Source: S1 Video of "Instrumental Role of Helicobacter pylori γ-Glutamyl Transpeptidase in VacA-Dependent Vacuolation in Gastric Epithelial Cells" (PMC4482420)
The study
The authors co-culture human gastric cells with H. pylori, either the wild-type parental strain or mutants lacking particular genes, and test whether the secreted bacterial enzyme γ-glutamyl transpeptidase (GGT) has any part in vacuole formation in host cells. The bacterial toxin VacA was already known to be involved in this process.

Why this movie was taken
It is the wild-type infection in a set of three recordings; the others show cells infected with a mutant lacking ggt and uninfected cells. AGS cells (a human gastric adenocarcinoma line) were seeded in a plastic-bottom dish, grown for 24 h, then infected with H. pylori strain 88-3887 (vacA s1/m1) at a stated MOI of 1:100. Single-panel phase contrast, no fluorescent marker or dye, at 37°C and 5% CO2. Images were taken every 5 min for 24 h; the printed clock runs from 00:00:00 to 24:00:00 (hours first), timed from the start of infection. Scale bar 20 µm.

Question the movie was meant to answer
Do vacuoles form in AGS cells during infection with the wild-type strain, and if so when, where in the cell, and do their number and size change?

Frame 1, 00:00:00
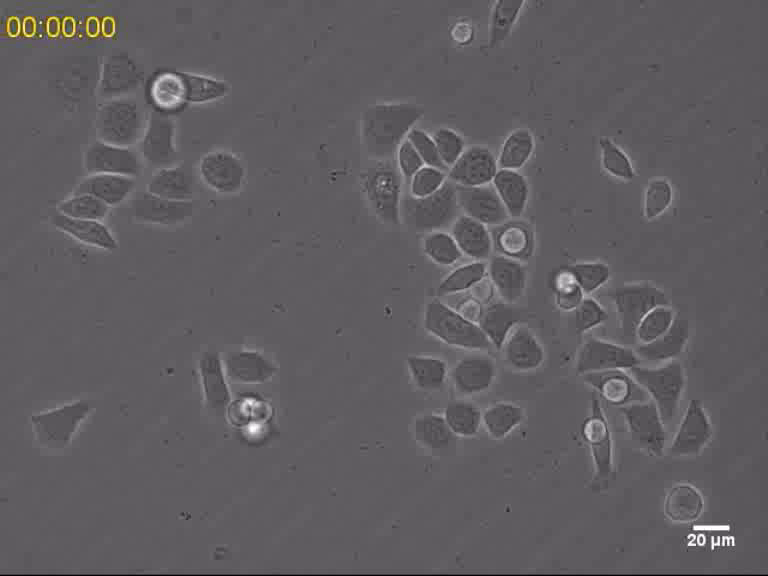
AGS cells are gastric epithelial cells that take up fluid and surface proteins into endosomes, where the V-ATPase pumps in protons. From other work, VacA secreted by H. pylori is endocytosed and forms anion channels in late endosomal membranes. Chloride entry then allows more proton pumping, and weak bases such as ammonia are trapped inside as ammonium, drawing in water until the compartment swells into a vacuole. GGT releases ammonia when it hydrolyses glutamine, so it could plausibly add to this swelling. Urease is another ammonia source, and this wild-type recording alone cannot separate the contributions.

At the start of infection, the cells are in their baseline state: most are spread and attached, in small islands or singly, with polygonal to spindle outlines and fairly uniform, phase-dark cytoplasm. No widespread clear vacuoles are visible. One cell at the edge of the central island already has a few bright granules near its middle, so some vesicles precede any toxin effect. The large refractile spheres over several cells approach the size of whole cells; they are probably rounded, dividing or dying cells lying on or engulfed by neighbours, and should not be counted as toxin-induced vacuoles. Individual bacteria cannot be identified confidently among the small specks.

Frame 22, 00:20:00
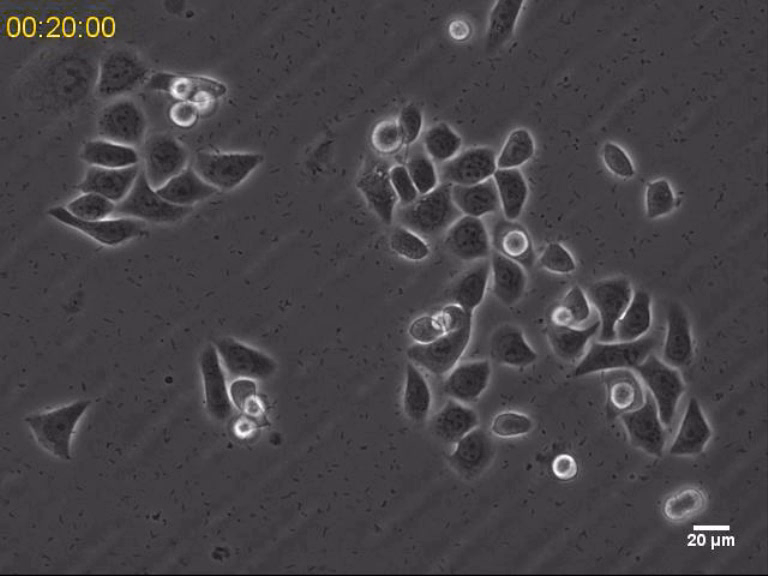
The AGS cells are still in a pre-vacuolation phase, crawling and spreading while bacteria gather around them. Short dark rods, very likely H. pylori, now dot the dish between cells. Settling probably brings them down, though sharper contrast also makes them easier to see, so their increase cannot be counted as growth.

No clear vacuoles have appeared in the dark cytoplasm, where nuclei and nucleoli show. This fits the time probably needed for VacA to be secreted, taken up and trafficked to late endosomes. The pre-existing granular cell remains the exception.

Motility and shape change dominate: an oval cell beside the left island spreads to a point and joins it, and neighbours shift contacts. A flat cell atop the central island has apparently rounded up, perhaps for mitosis, while the isolated round cell near the scale bar lengthens and pinches at its middle, probably dividing. The refractile body on the left island separates into three, supporting the view that such spheres are whole or fragmented cells, not toxin-induced vacuoles.

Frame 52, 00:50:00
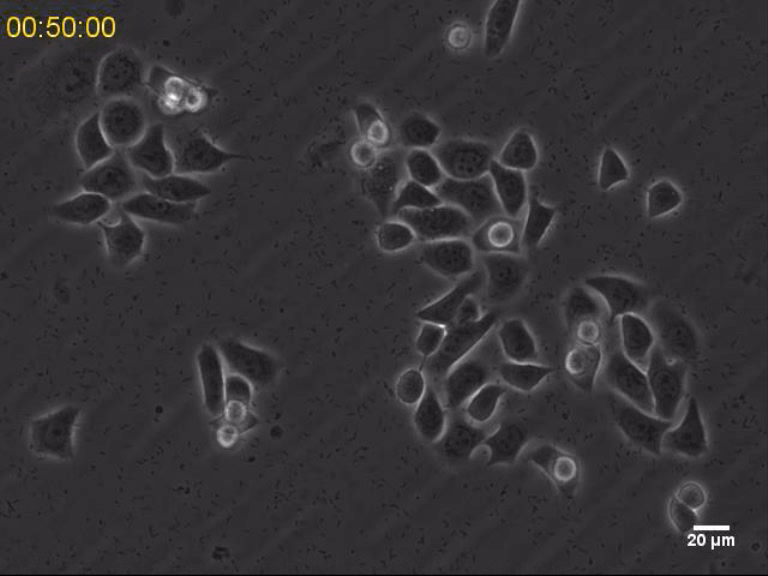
The AGS cells are still motile and dividing, and none shows distinct cytoplasmic vacuoles after 50 minutes of infection. If VacA is already being internalised, its endosomes have not swollen enough to resolve here.

Two divisions complete. The pinched cell near the scale bar has separated into two daughters, one now darker and flatter, probably as it rebuilds adhesions after mitosis. The cell that rounded at the top of the central island elongates by 00:30 and is cleaved into two by 00:35-00:40, so its rounding was mitotic; both daughters are still bright, compact spheres at 00:50. Rounding alone does not mean division, though: a cell beside the central sphere rounds briefly, then flattens into a wedge.

Other refractile spheres travel with their host cells. Two sphere-bearing cells in the right island come into contact, one having crawled roughly 30 µm, while the formerly isolated lower sphere now sits within a spreading cell. Engulfed bodies, attached bodies or rounded cells resting on neighbours would all fit; they predate any visible vacuolation. In the central island, the overlapping cells separate, and one small rounded cell remains joined to its neighbour by a thin tether. The elongated shapes can be explained by crawling, without invoking a bacterial effect.

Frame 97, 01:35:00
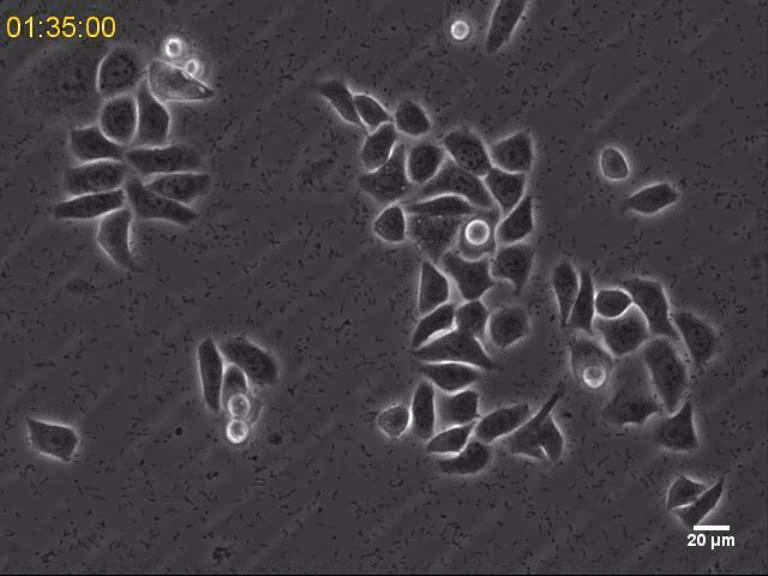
The AGS cells still show no clear vacuolation at 1 h 35 min. Most cytoplasm remains dark and uniform, and the few fine bright dots in a flat cell beside the central sphere may be ordinary vesicles. Any VacA-driven endosomal swelling remains below what phase contrast resolves.

The two daughters at the upper tip of the central island finish their readhesion: both are bright spheres until about 01:05-01:10, then dark, spread cells by 01:20, roughly 40 minutes after cleavage. This gives a working time for postmitotic spreading and shows that a bright sphere can simply be a young daughter cell.

Other large spheres are lost less clearly. One in the right island is gone by about 01:05. The lower central cell loses its sphere within about 5 minutes, appears pale and rounded, then flattens and extends a long process. On the left island, two bodies shift beyond their host's edge, and the host looks paler and textured. Release of engulfed bodies, detachment, or respreading of a rounded cell could explain these losses.

Motility remains high: another sphere-bearing cell crawls to the central island and back, while left-island neighbours align into elongated rows. One small cell rounds and reflattens repeatedly without visible division.

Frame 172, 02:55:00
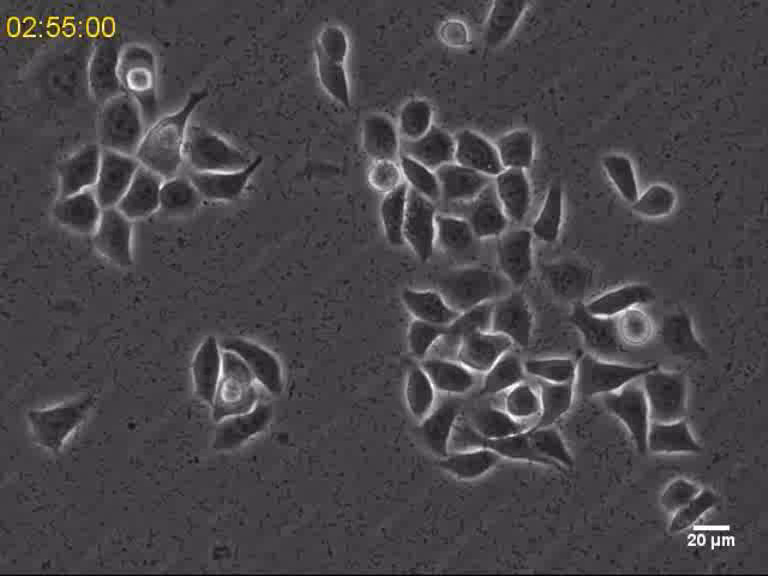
The AGS cells are mainly remodelling their islands, and none shows unequivocal VacA-type vacuolation by 2 h 55 min. Fine bright dots persist in a few central cells. The pale, textured former sphere host on the left island now spreads among its neighbours and extends a process, but its granules are too ambiguous to call early vacuoles.

Cells crawl into the gap between the central and right islands, joining them loosely, while a pair leaves the central island's upper tip and migrates together. Contacts therefore turn over readily, in keeping with the motility seen since early infection.

The lowest bright sphere in the small lower-left cluster darkens, flattens and spreads between about 2:00 and 2:30. This one was a living, rounded cell that reattached, not an engulfed body or a vacuole. The large spheres in the central and right islands disappear early, their fate less clear. Three cells there look newly rounded after 2:40, possibly entering mitosis, though no division is visible yet.

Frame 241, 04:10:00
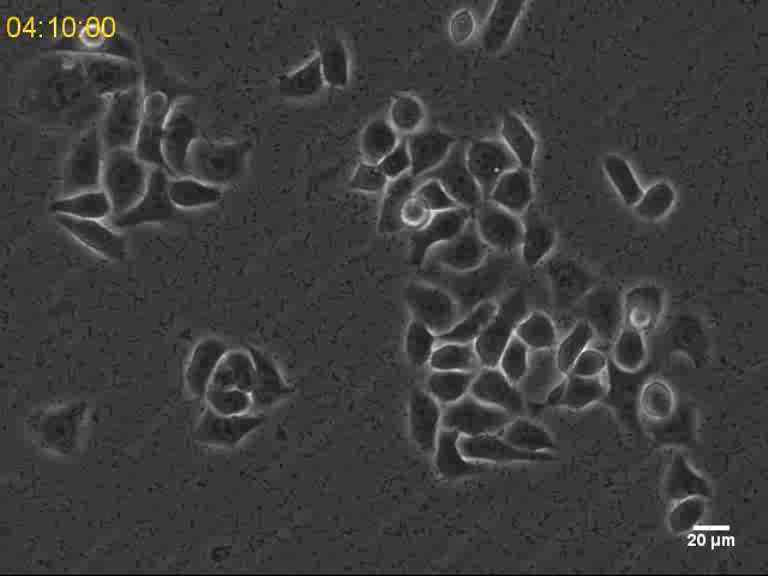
The AGS cells are still cycling and reshaping, and none shows definite VacA-type vacuolation at 4 h 10 min. The isolated bright dot in an upper central cell is a single granule, too little to count as endosomal swelling.

Two of the three cells that had newly rounded were mitotic. The one at the edge of the upper central island and the one in the right island each become paired small spheres by 3:20, and the upper pair then darkens and flattens within about an hour as the daughters probably rebuild adhesions. The third flattens by 3:20 without a clear division, so rounding remains an ambiguous sign. Infection has not blocked cytokinesis at this stage.

The central sphere in the lower-left cluster also gives way after 3:35 to two dark, bordered profiles, suggesting a living cell that divided or spread rather than a vacuole; its cytokinesis is not resolved. Other cells have newly rounded in the upper central and right islands, while neighbours keep exchanging contacts.

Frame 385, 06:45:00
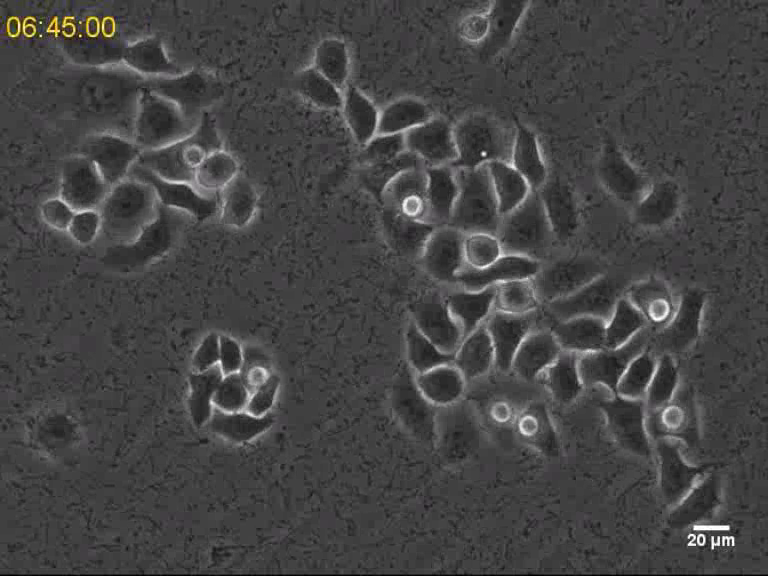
The AGS cells are dividing and respreading at 6 h 45 min, still without definite VacA-type vacuoles, while the bacteria between them build up. Dark rods in a cell-free strip have roughly tripled in density since the first hour, and some now lie end to end as long threads. Settling should have finished long before, so H. pylori is probably multiplying, and the cells face a rising supply of toxin and ammonia-producing enzymes. Any resulting swelling remains below what phase contrast resolves.

Infection has not stopped cytokinesis. In the lower-left cluster, two cells round by 5:25 and each becomes a pair of spheres by 5:50. The upper pair flattens within about 30 minutes, whereas one daughter of the other pair is still round. Cells at the lower edges of the left and central islands, and the large round cell in the right island, also split into pairs.

Some daughters stay compact far longer than others. The lower central pair remains bright for about an hour while moving apart, apparently resting on or within a pale spread cell. Their origin in a division means such rings are not vacuoles, despite looking intracellular. The upper right sphere, which persists throughout, is less certain: it could be a stalled, dying or engulfed cell. Meanwhile, the migrating upper pair rejoins the central island as a chain.

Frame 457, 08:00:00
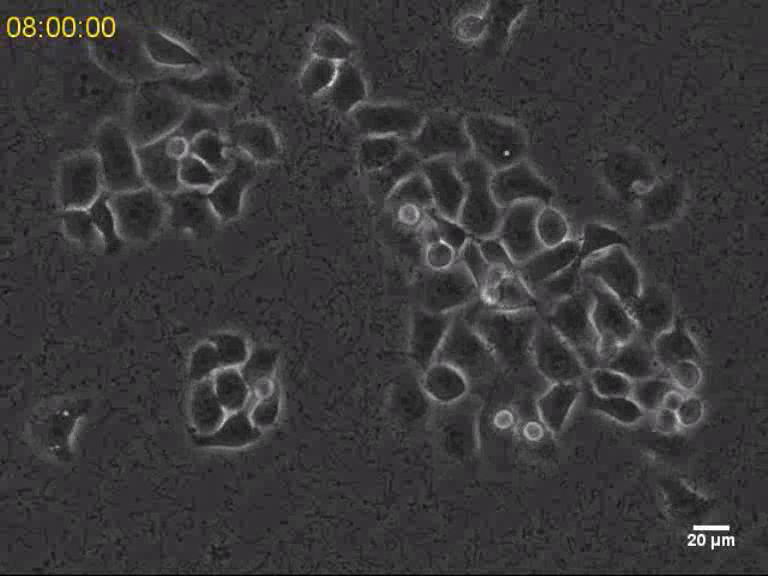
The AGS cells pass through a cluster of divisions, still without definite VacA-type vacuoles at 8 h. Round cells in the central and left islands split into pairs by 7:00, and their daughters become dark and angular by about 7:25. Another in the right island rounds at 7:00, divides by 7:25 and flattens by 7:50, so mitosis and readhesion still run quickly despite infection.

The lower right sphere now looks like a body carried by a living cell: its host rounds around it by 7:25 and probably divides, leaving three rounded profiles by 7:50. Just below the first central division, two more cells round and become an irregular, bright cluster; overlapping mitoses or blebbing death could explain it. A dark oval beside the upper central cells is a neighbour that rounded after crawling in, not a vacuole.

The isolated lower-left cell gains a few bright granules as it becomes crescent-shaped. These could be swelling endosomes, but ordinary vesicles fit equally well.

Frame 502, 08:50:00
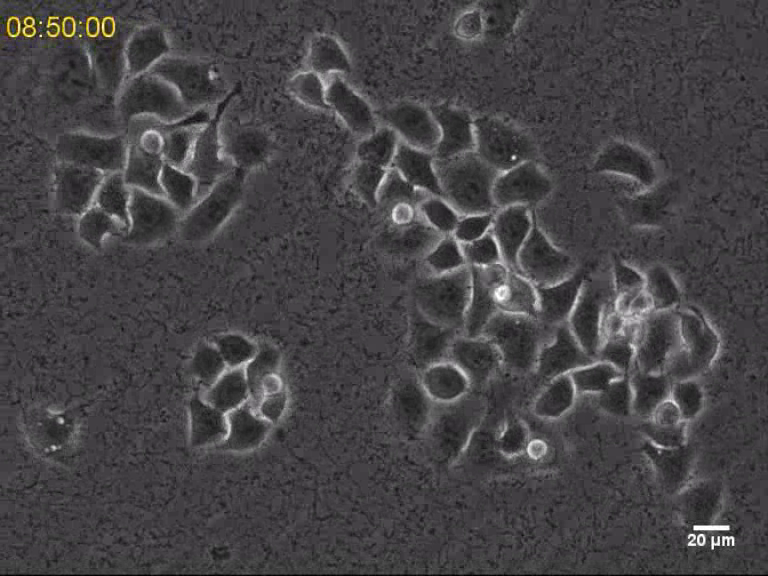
The AGS cells keep dividing and respreading, and at 8 h 50 min none shows definite VacA-type vacuoles. The central round cell splits by 8:10, and its daughters are dark and angular by about 8:35.

In the lower right cluster, two of the three rounded profiles flatten while one ring remains, as expected if the host divided and its daughters respread around a persistent carried body. One of the lower central spheres pales and, by 8:45, gives way to a dark, angular cell, so it was probably a living cell slow to reattach. Its neighbour stays refractile.

The irregular cluster just below the central division condenses to a compact bright body beside a pale ring. This favours a dying or engulfed cell over overlapping mitoses, though the ring's nature is unclear. In the right island, two adjoining rounded profiles appear by 8:25, shrink, and abruptly become a lobed cluster at 8:50, suggesting blebbing, perhaps death, or vigorous postmitotic remodelling.

The isolated lower-left cell keeps only a few granules.

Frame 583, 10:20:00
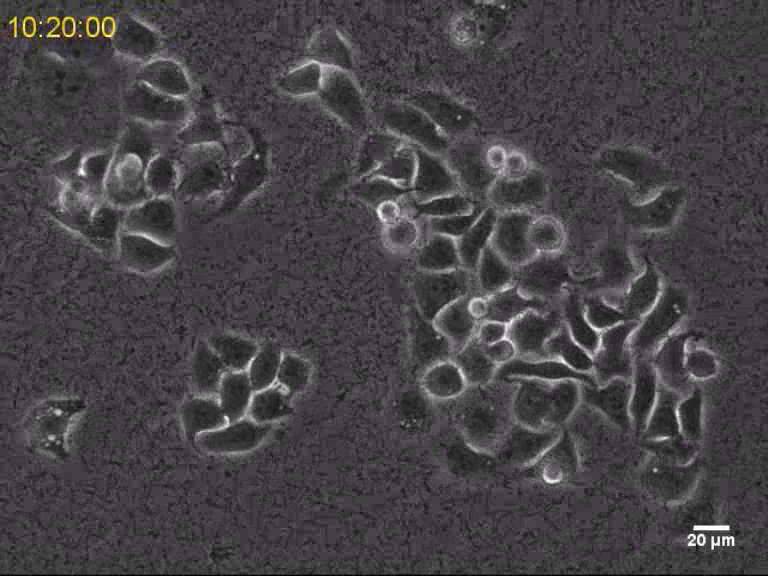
The AGS cells are still dividing and respreading, with no definite VacA-type vacuolation by 10 h 20 min. The lobed cluster in the right island resolves by 9:05 into four small spheres, then the spheres disappear among dark, flattened cells by about 9:50. Two nearby divisions with vigorous postmitotic blebbing explain it better than death.

Division continues: an upper central cell rounds by 10:00 and is a pair by 10:20, while a pale rounded cell beside the persistent central sphere gives way to two small profiles. The rings in the lower-left and lower-right clusters vanish by about 9:20, so the lower-right "carried body" may have been a slow-spreading cell.

Right-island cells become narrow and tightly packed. CagA-positive strains elongate AGS cells in other work [PMC8777890], but this strain's CagA status is not given, and crowding and crawling also fit. The isolated lower-left cell shows more bright granules as it retracts, a cell at the central island's lower-left edge has several, and a right-island cell gains a few near its margin from about 10:00. These are candidates for early endosomal swelling, though ordinary vesicles remain possible. The bacterial layer has meanwhile thickened to a near-continuous mat of rods between the islands, so every cell edge now borders bacteria.

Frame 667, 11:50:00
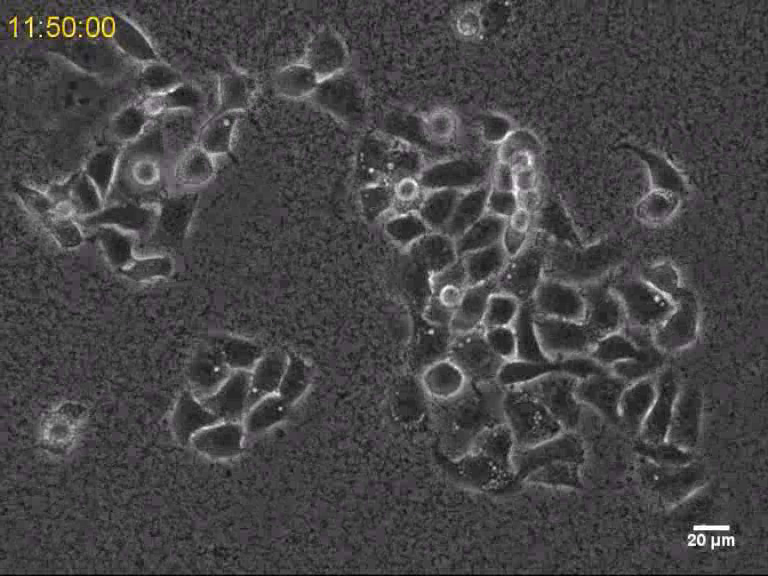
The AGS cells are probably beginning to vacuolate. Bright granules, previously confined to a few cells, now appear as clusters within the cytoplasm of several: a cell at the upper left of the central island (granular from about 10:45), cells along its lower edge, and, more sparsely, cells of the lower-left cluster from about 11:05. Spread across separate islands fits endosomes swelling as VacA channels and trapped ammonium draw in water. They are still only about 2-3 µm or less, so ordinary vesicles or lipid droplets remain possible, and this wild-type recording cannot show GGT's share.

The onset comes as the bacteria close into a carpet so dense that single rods are hard to separate. Added VacA vacuolates cells within a few hours in other work [PMC4926140], so the long delay here is probably the time the bacteria need to multiply and to accumulate enough toxin and ammonia; the timing is a correlation only.

Division continues alongside. A cell at the lower edge of the left island rounds by 10:35, is a pair by 11:05 and flattens by 11:35. The large round cell at the central island's right margin becomes a cluster of small spheres by 11:05, then compact dark cells, consistent with division. The isolated lower-left cell retracts into a granular disc with a bright central ring, which could be a vacuole or simply its rounded, thickened body.

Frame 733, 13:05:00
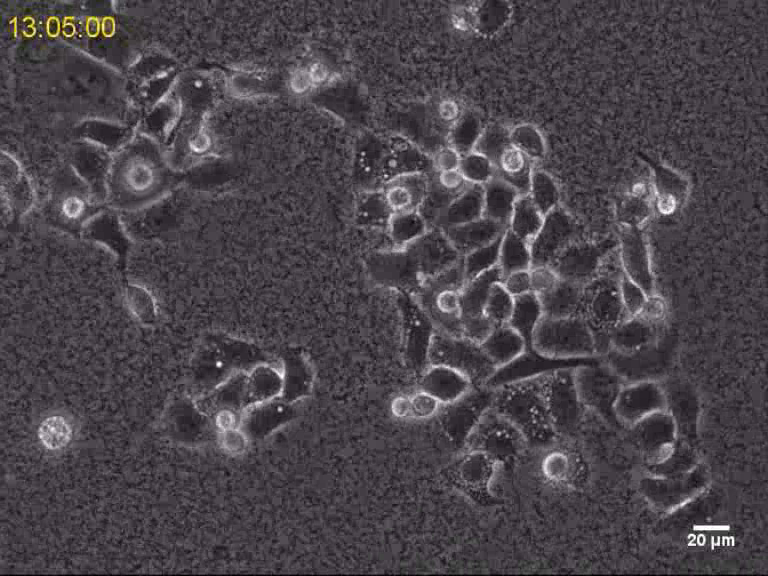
The AGS cells are still probably in early vacuolation: bright granules become more conspicuous in cells that already had them and appear in another part of the sheet. The upper-left central cell holds several larger dots, and lower central cells carry dense clusters. In the right island, a flat cell shows a beaded ring around a dark oval, probably its nucleus, by 12:50. A perinuclear position fits late endosomes, where VacA channels would promote swelling, but the granules remain only a few micrometres wide, so lipid droplets or ordinary lysosomes are not excluded. Many neighbours stay uniformly dark, so the response is uneven.

Granule-bearing islands still divide. Cells at the lower edge of the lower-left cluster and beside the lower central island round by 12:15 and are pairs by 12:40; upper central and upper-chain cells round by 12:40 and are pairs by 13:05.

The isolated lower-left cell contracts into a granular sphere by 12:50, making its earlier central ring more likely a thickened cell body than a vacuole; mitosis or death could follow.

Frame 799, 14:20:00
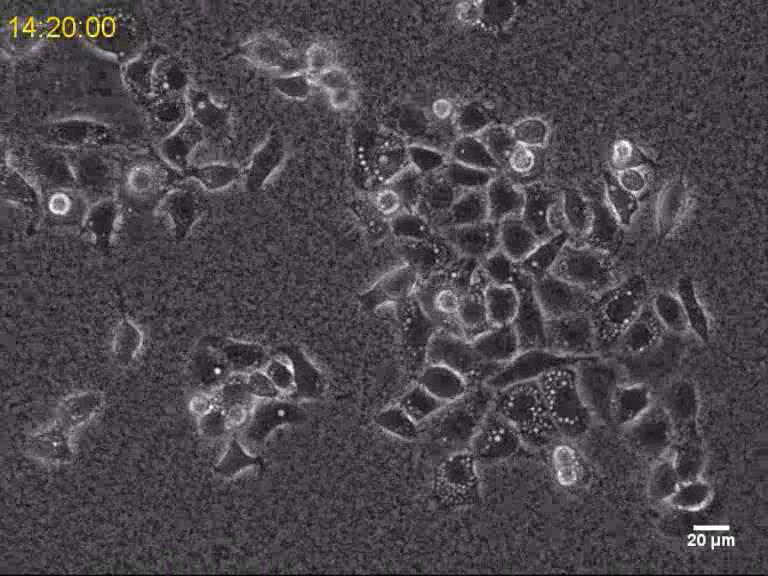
The AGS cells have moved into convincing vacuolation, with vesicles becoming more numerous and larger within individual cells. In two adjoining lower central cells, scattered granules become dense fields of round, bright vesicles, some about 3-4 µm, packed around dark nuclei, with the change clearest after about 13:45. The cell below them and the flat right-island cell gain similar perinuclear rings, and left-island cells now show some granules too. This placement and progressive growth favour late endosomes swelling osmotically, and probably fusing, over static lipid droplets, though no fusion is resolved. Many neighbours remain uniformly dark, perhaps because toxin uptake differs between cells.

Vesicle-bearing cells can still divide: the isolated lower-left granular sphere is a pair by 13:30 and spreads into two flat cells by 14:20, settling its earlier ambiguity in favour of mitosis. The bright sphere below the central island becomes double by 13:15 but stays rounded for over an hour, so slow readhesion or distress is possible.

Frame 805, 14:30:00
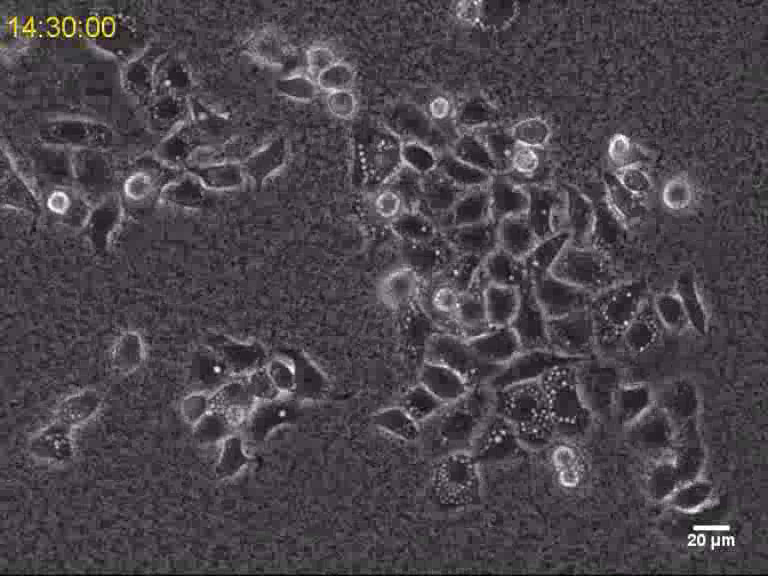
The AGS cells keep their vacuoles but do not measurably enlarge them over these 10 minutes. The two adjoining lower central cells and the cell below them hold much the same fields of bright, perinuclear vesicles, as expected if osmotic swelling proceeds over tens of minutes to hours. Vesicles look clearer in the middle of the lower-left cluster and in one daughter of the isolated pair, but changing focus could account for much of that.

The faster change is in adhesion and cortical tension. A spindle-shaped cell just outside the right edge of the central island rounds into a sphere by 14:25, and a wedge-shaped cell on that island's left margin rounds by 14:30. On the left island, the large flat cell with a central ring, already drawn in at 14:20, contracts into a compact bright sphere by 14:30. Mitotic entry is likely for the first two and possible for the third; detachment or death is also possible, and no division is visible yet. In the lower-left cluster, a bright rounded cell at the left edge gives way to dark, flatter profiles, consistent with respreading. Shape changes therefore continue alongside vacuolation.

